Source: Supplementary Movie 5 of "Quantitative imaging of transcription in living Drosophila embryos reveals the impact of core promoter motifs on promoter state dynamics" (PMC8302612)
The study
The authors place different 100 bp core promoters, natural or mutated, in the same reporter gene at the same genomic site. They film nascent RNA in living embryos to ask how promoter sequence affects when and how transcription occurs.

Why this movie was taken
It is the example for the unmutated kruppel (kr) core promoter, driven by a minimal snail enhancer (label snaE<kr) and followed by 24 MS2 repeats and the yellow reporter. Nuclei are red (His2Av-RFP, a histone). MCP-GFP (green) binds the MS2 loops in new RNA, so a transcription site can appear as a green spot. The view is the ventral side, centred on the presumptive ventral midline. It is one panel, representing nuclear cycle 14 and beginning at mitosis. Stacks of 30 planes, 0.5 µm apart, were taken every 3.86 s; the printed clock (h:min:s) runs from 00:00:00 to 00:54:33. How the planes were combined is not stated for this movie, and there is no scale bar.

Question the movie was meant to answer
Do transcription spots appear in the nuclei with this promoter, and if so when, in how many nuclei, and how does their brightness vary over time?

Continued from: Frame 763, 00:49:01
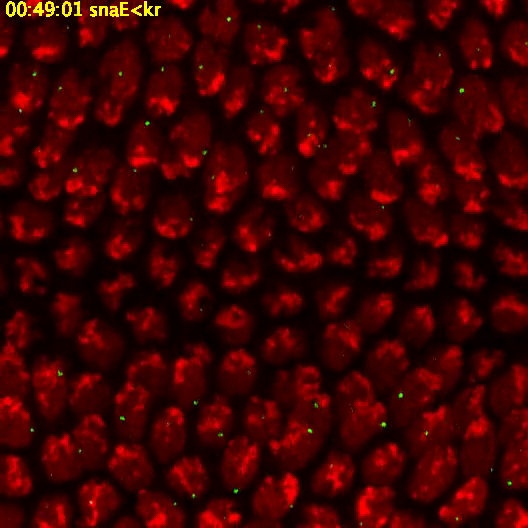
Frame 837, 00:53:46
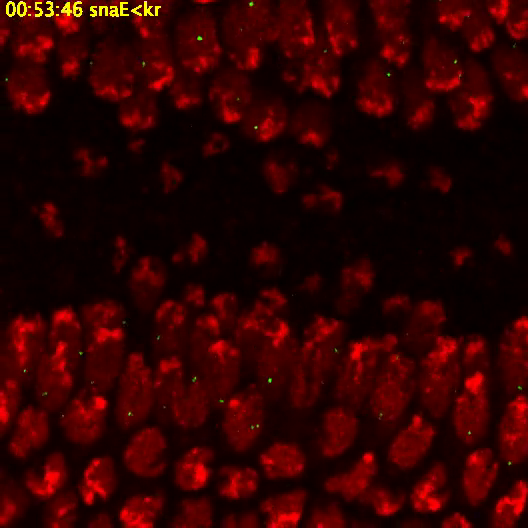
The mesoderm is now invaginating, which confirms the furrow suspected at 00:49:01. Midline nuclei shrink and disappear slowly at first, then faster from about 00:51:00, leaving a nearly empty band. The last remnants are mostly bright His2Av-RFP clusters, as expected if nuclei sink basally and their heterochromatin-rich apical ends leave the imaged depth last. The whole sheet shifts sideways, carrying the furrow with it, but one flank travels nearly twice as far as the midline nuclei and the opposite flank less far than they do. Both flanks therefore close on the furrow, probably pulled by apically constricting neighbours, and nuclei of the faster flank lengthen toward it.

The flanks keep transcribing: about 30 to 35 MCP-GFP spots are detectable, though fewer are strong. One locus near the furrow stays active until about 00:53:00, then fades, through weaker initiation or tilting out of depth. Because many spots lie away from the apical clusters, sinking would hide them early, so midline silence cannot be read as promoter shutdown.

Rounder nuclei drawn in behind the moving flank are almost all spotless, possibly because they lie beyond the snail enhancer's active domain.

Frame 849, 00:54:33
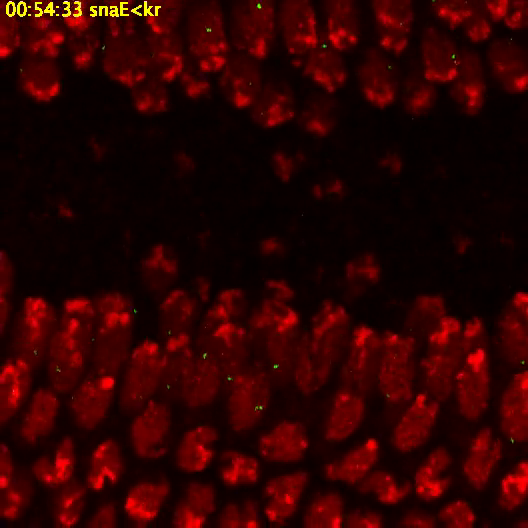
The mesoderm keeps sinking as the movie ends. Most remaining midline clusters of His2Av-RFP fade or vanish progressively through the interval, as expected if the heterochromatin-rich apical ends are leaving the imaged depth. The sheet still shifts sideways, and the flank moving toward the furrow travels about twice as far as the midline, so only part of its motion is true convergence, probably driven by apical constriction.

The flanks still transcribe, with about 25 detectable MCP-GFP spots. One elongated nucleus loses its strong spot by about 00:54:10 while a close neighbour brightens, then weakens by the end, and another stays active throughout. One flank nucleus carries two distinct points that merge by about 00:54:10 and part again by the end, the clearest sign here that a single spot can hold two replicated sister loci. A spot at the opposite furrow edge fades after 00:54:10, perhaps by tilting out of depth.

The kr promoter thus fires from about five and a half minutes after anaphase, recruits nuclei slowly until almost all have fired, and sustains asynchronous, fluctuating output into gastrulation. The rounder outer nuclei remain almost spotless.

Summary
The embryo begins as a syncytium in the mitosis before cycle 14. Chromosome separation crossed the field as a wave, starting by about 00:00:00 and reaching the last nucleus by 00:01:32. Nuclei then decondensed and swelled in roughly the same order, probably as Cdk1 activity fell and nuclear import resumed. The snail enhancer, normally activated by Dorsal and Twist, drives the kr core promoter; MCP-GFP spots report nascent RNA there.

The first persistent spots appeared at about 00:06:00. Loci then joined one by one over some 20 min, until nearly every followed nucleus had fired. Active loci rose and fell independently, but complete shut-offs were a minority: once on, a typical locus was detectable about 90% of the time until gastrulation began. This fits promoters whose initiation rate fluctuates stochastically. Active nuclei levelled off near 80 of 110 from about 00:28 to 00:45. Meanwhile His2Av-RFP resolved into coarse clusters and nuclei narrowed until about 00:31, consistent with cellularization. From about 00:46:50 flank nuclei tilted and lengthened, and by 00:53:46 midline nuclei had sunk into the ventral furrow, while flank loci kept transcribing to the end.

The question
Spots do appear with this promoter. None was convincing through 00:03:36. Of roughly 110 nuclei that can be followed, persistent spots were present in four at 00:06:33, about 35 at 00:13:22, 65 at 00:19:02, 75 at 00:21:21, and 80 to 90 from 00:28:10 to 00:42:12. The median first firing was near 00:16, and about 90% had fired at least once by 00:28:10. Brightness fluctuated asynchronously, with fading and recovery (00:15:10 to 00:18:00) and a nearly complete burst (00:39:30 to 00:41:41). Total spot signal was steady from about 00:26 to 00:42. About 25 spots remained at 00:54:33.

The movie answers presence, onset and asynchrony clearly. Counts depend on the detection threshold, and late losses include nuclei leaving the imaged depth. One movie cannot show which features the kr sequence causes. In the same study's movie of the promoter with its initiator mutated, activation starts at a similar time but reaches more and brighter spots; that is one embryo, and its display scaling may differ.

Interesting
Some spots resolve into two and merge again, as near 00:19:02 and in one flank nucleus around 00:54. Replicated sister loci probably separate briefly, so one spot can combine two promoters' output. Confidence is moderate: the late case repeats, but movement between planes can mimic doublets. Faster three-dimensional imaging with a DNA tag on the locus would test this.

Midline loci went dark between about 00:45:10 and 00:47:44, minutes before their chromatin left view, while His2Av-RFP clusters came to face the furrow from both flanks. The clusters are probably apical heterochromatin (PMC8116211). Either the midline reporter shuts off as constriction begins, or it lies more basally and sinks out of depth first. The timing and mirror pattern are clear, the cause is not, since spots lie opposite the clusters consistently on only one flank. Side-view imaging with HP1 and membrane markers would separate these.

Nuclei drifted outward after the mitotic wave, then back from about 00:02:57. In other syncytial embryos collective displacements also follow anaphase and relax slowly (PMC3813724). Cortical contraction and relaxation may drive this flow and help restore spacing. The reversal is clear, its cause a guess. Imaging myosin with a Cdk1 sensor, then locally blocking contractility, would test it.

